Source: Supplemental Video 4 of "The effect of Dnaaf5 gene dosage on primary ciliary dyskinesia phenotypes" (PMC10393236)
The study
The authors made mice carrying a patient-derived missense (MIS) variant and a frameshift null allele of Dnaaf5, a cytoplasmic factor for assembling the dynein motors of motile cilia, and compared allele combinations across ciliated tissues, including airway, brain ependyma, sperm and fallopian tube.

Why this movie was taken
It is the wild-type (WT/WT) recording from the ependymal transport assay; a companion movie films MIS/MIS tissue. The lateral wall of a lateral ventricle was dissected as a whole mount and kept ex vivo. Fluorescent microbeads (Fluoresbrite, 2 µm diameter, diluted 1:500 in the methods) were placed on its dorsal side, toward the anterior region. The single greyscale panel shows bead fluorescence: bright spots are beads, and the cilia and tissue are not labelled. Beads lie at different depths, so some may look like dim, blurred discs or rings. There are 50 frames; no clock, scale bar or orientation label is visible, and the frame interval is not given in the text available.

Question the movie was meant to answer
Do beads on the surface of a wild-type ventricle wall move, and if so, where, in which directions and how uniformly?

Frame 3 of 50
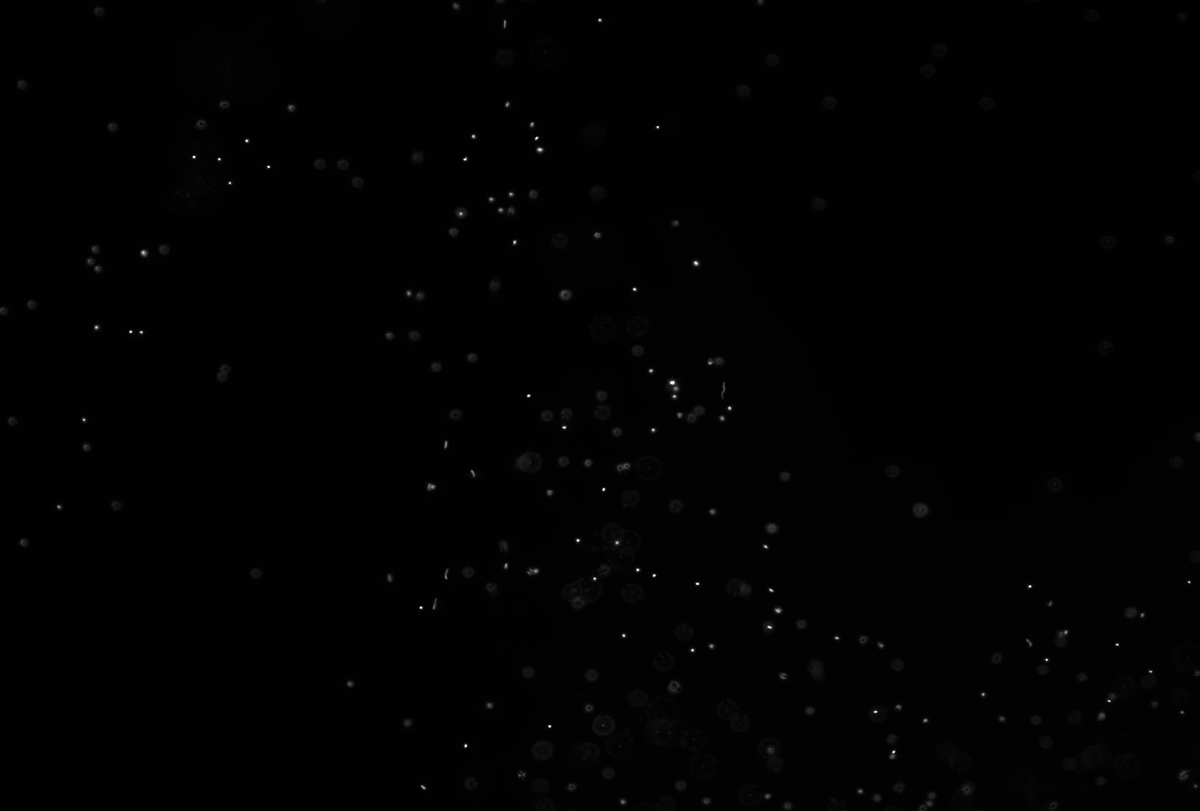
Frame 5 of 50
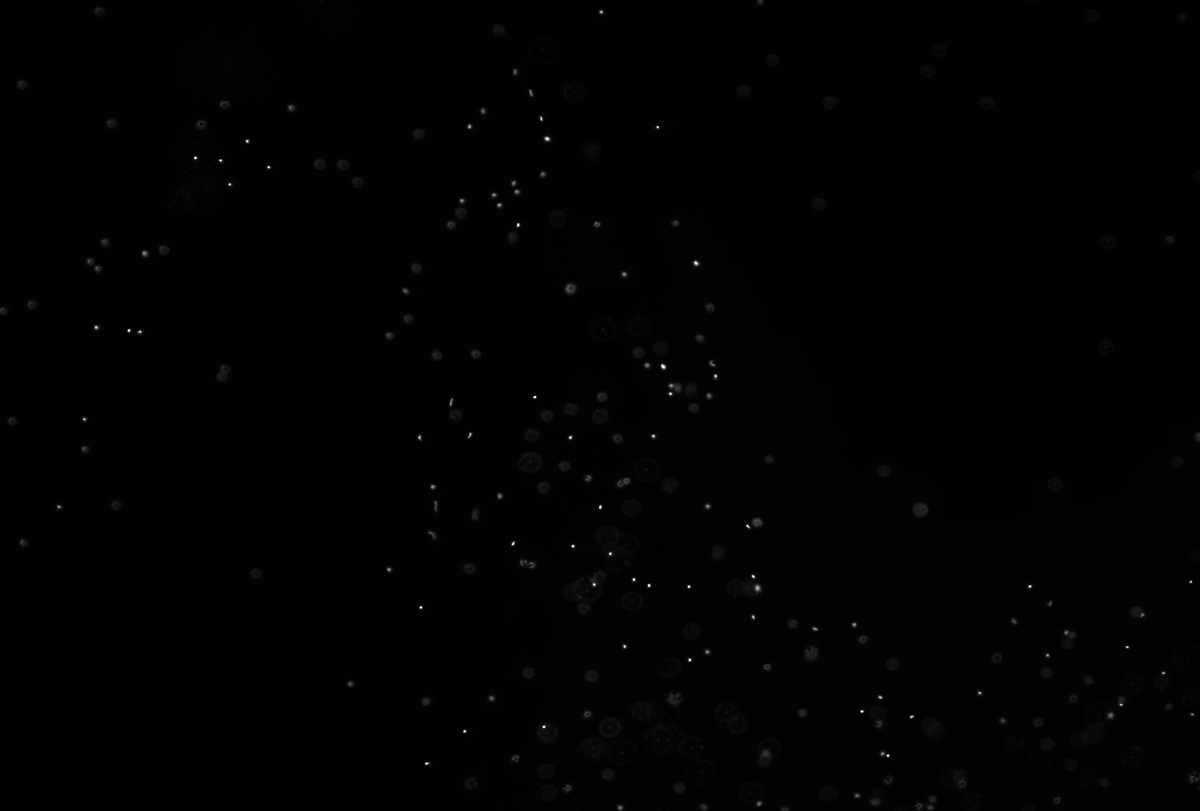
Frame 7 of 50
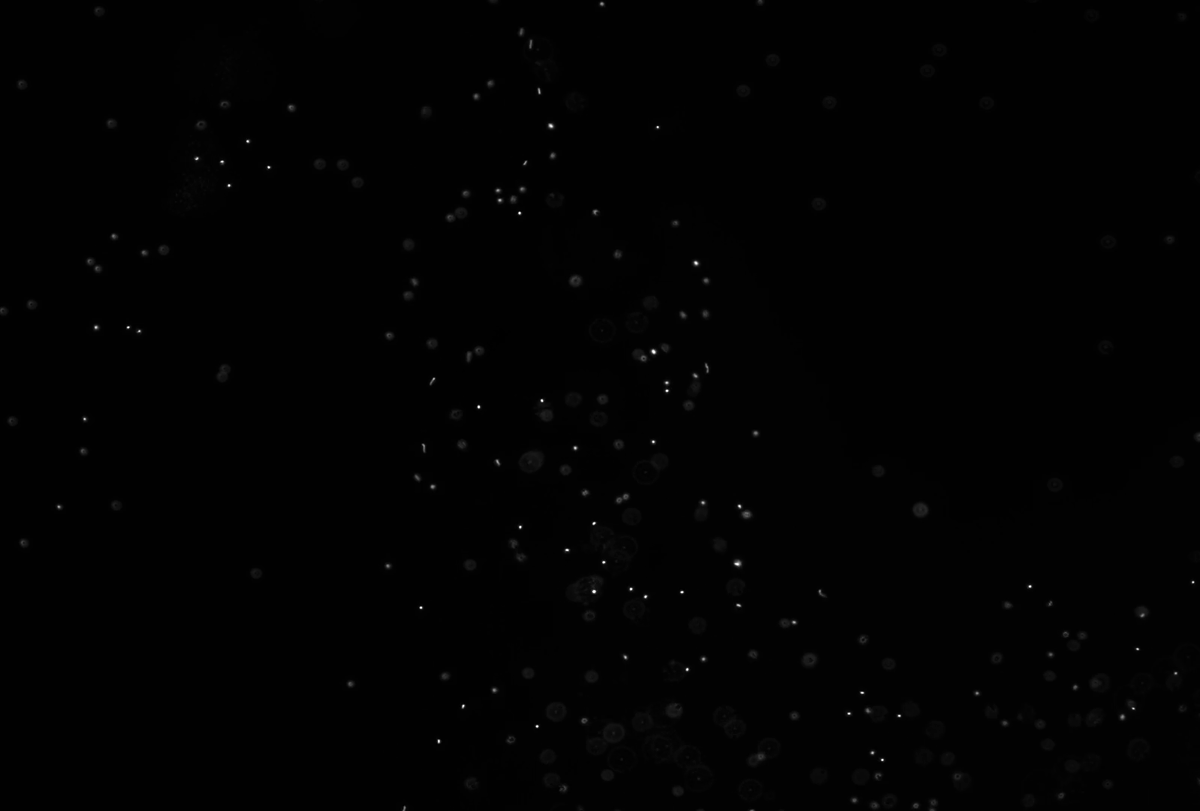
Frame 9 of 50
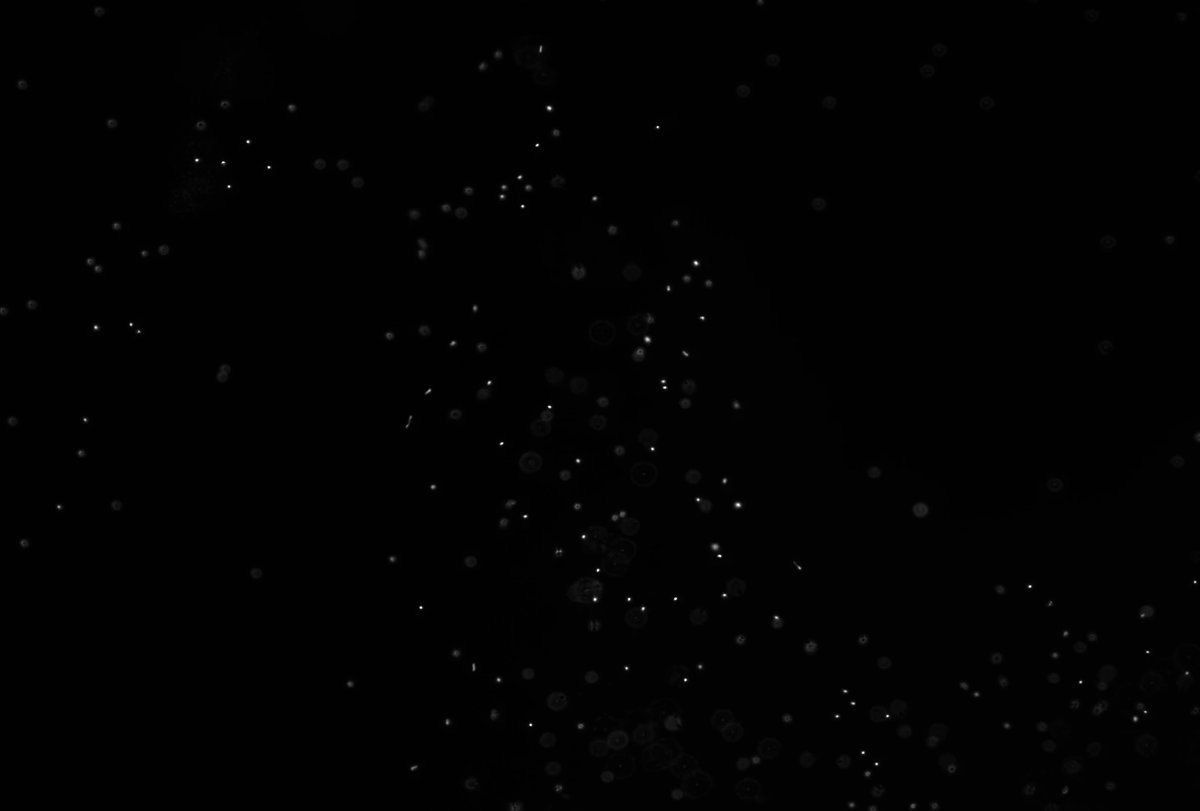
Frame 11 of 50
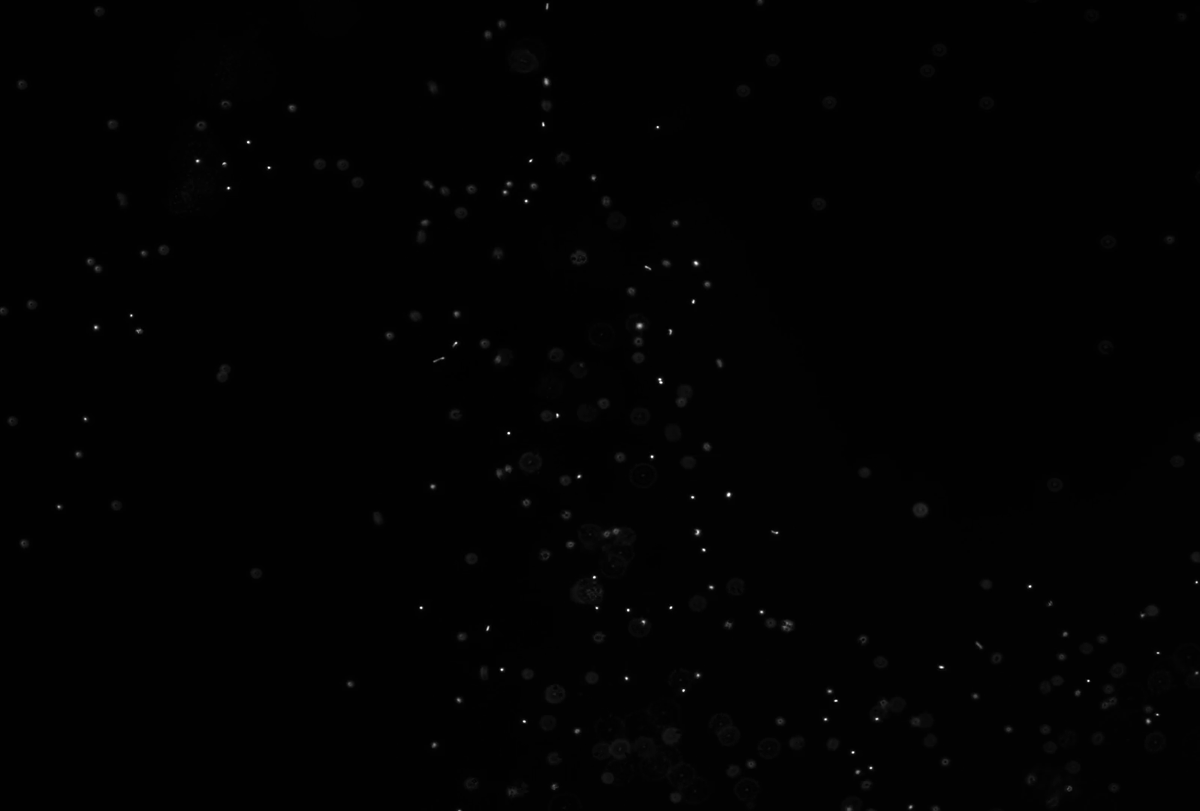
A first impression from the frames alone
A strongly defocused bead creeps backward through the whole movie at a small fraction of the sharp beads' return speed. Seen: one large ring stays identifiable from about frame 2 to frame 50 and slides slowly and steadily toward the broad end, roughly 40 close-up pixels in all. Nearby sharp interior beads cover about 7 per frame at their fastest. Other large rings close by do not move, so this is not stage drift. Inference: the ring is about as blurred as the immobile rings, which are probably stuck to the wall. If it lies on the same side of focus, it sits close above the wall, where the return current is then almost still and fastest higher up. Reverse-beating central cilia should instead carry near-wall fluid at least as fast. This is the only evidence I found that bears on the choice my notes left open, and it leans toward passive recirculation driven from the margins. The sign of defocus is unknown, so the ring could instead lie far above the wall.

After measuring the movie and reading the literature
Out-of-focus beads lag behind sharp beads
A blurred bead over a normal mouse brain ventricle wall crawls at about a fifth of the speed of nearby sharp beads, but 18 of 19 moving blurred beads there lag too, as depth differences in fluid speed could explain, so it does not show what drives the current.

What cannot be tested comes first. Nothing here gives the bead's side of focus, its height, or the beat of the cilia below, so the driver of the current stays open. The one stand-in available, ring radius as a height gauge, came out against a simple reading.

In this wild-type movie beads stream along the flanks of a band and back through its interior. The first reader singled out one very blurred bead that creeps back slowly and read it as a nearly still layer above the wall, hence a passive return current.

The bead is real. It is followed in 50 of 50 frames, moves about 47 pixels and keeps a 12-pixel radius. Sharp beads within 25 pixels run four to five times faster. The field does not drift.

It is not special. With immobile beads removed, fragments merged and sharp tracks compared with their own neighbours, 18 of 19 moving rings in the interior lag local sharp flow, against 9 of 32 sharp tracks. In the mutant movie 35 of 35 moving rings lag, against 58 of 135 sharp tracks, and 13 rings go against the local sharp flow. Other big rings are not all still: 13 in the broad end move at 0.44-0.99 of sharp flow.

The simplest account, inferred, is that speed changes with depth and focus sits in a fast layer. Speed changing with height above cilia is known for nasal cells. Evidence against a simple version: radius does not predict speed within a zone, two beads gained on the sharp flow as their rings widened, one slightly defocused bead kept pace and another outran its poorly defined surroundings, and the creeper's direction departs from sharp flow at both ends of its path. Defocus predicts lag on average, not bead by bead.

Stuck rings in the interior suggest an out-of-focus surface, but with an inverted microscope it could be wall or chamber bottom. A rough optical estimate with an assumed aperture puts the bead tens of micrometres off focus, so it says nothing about fluid at the cilia tips. Active central cilia remain possible: domains of differing beat direction are reported on this wall.

The paper pools bead speeds and draws two-dimensional tracks without treating depth; Supplemental Figure 5 shows no beads. Verdict: observation confirmed, mechanism undetermined, low interest. A calibrated z-stack with bead speed at several heights would settle it.

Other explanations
1. Slow layer next to the ciliated wall, return current passive and driven from the margins (the first reader's reading): about 30%, as one version of depth shear. FOR: fixed rings of similar radius in the interior. AGAINST: sign of defocus unknown; radius fails as a height gauge; a rough estimate with assumed NA 0.25-0.45 puts a 12-px ring about 25-45 um off focus, so it gives no speed within a few micrometres of cilia.
2. Slow layer near the chamber bottom, or far above the wall, with active cilia on the other side of the sharp beads: about 35%, the other version. FOR: inverted microscope. AGAINST: stuck-ring radius differs strongly over about 50 px ((530,462) versus (547,416)), unlike one flat plate, though two surfaces could do it.
3. Lateral shear or eddy edge as main cause: about 15%. FOR: direction mismatch at both ends; sharp tracks in the same strip vary (5 of 15 below 0.9). AGAINST: sharp beads within 25 px run 4-5 times faster.
4. Tether in mucus or rolling on cilia: about 5%. AGAINST: smooth motion at constant radius.
5. Drift, identity swap or compression: under 2%.
6. Tracker bias against fast rings: tested by giving rings the same link radius as sharp beads; the lag stayed. Fast rings lost by the 8-frame minimum remain possible.

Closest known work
Nearest: PMC5510807 (opened, passages): bead speed measured against height above beating human nasal cilia, essentially parabolic. Same: speed varies with height. Differs: airway cells, known height, fastest nearest cilia. PMC5510810 (opened, passages): the matching model. PMC11870595 (opened, passages): beads and cilia filmed together on mouse lateral ventricle wall; neighbouring domains beat in different directions, the active alternative; no depth profile in passages read. PMC7017332 (opened, passages): whirls on third-ventricle explants. PMC10924229 (opened, passages): bead speed on mouse lateral wall, no depth. PMC4557086 (opened, passages): ring size for 3D tracking, method. Left as new: only a count showing that defocused beads lag in these two ependymal movies, without calibrated depth.

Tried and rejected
Drift: none. Radius as height gauge: no within-zone correlation, and individual beads contradict it. Ring appearance as defocus sign: not separable. My first count (24 of 25) mixed immobile rings and possible fragments; replaced by a check. Halo tracks of sharp beads (core near 0) excluded by requiring a centre dot. Tracker swapped among overlapping rings at (600,332) and drifted at (589,592) and (638,325), so these are not fixed controls.

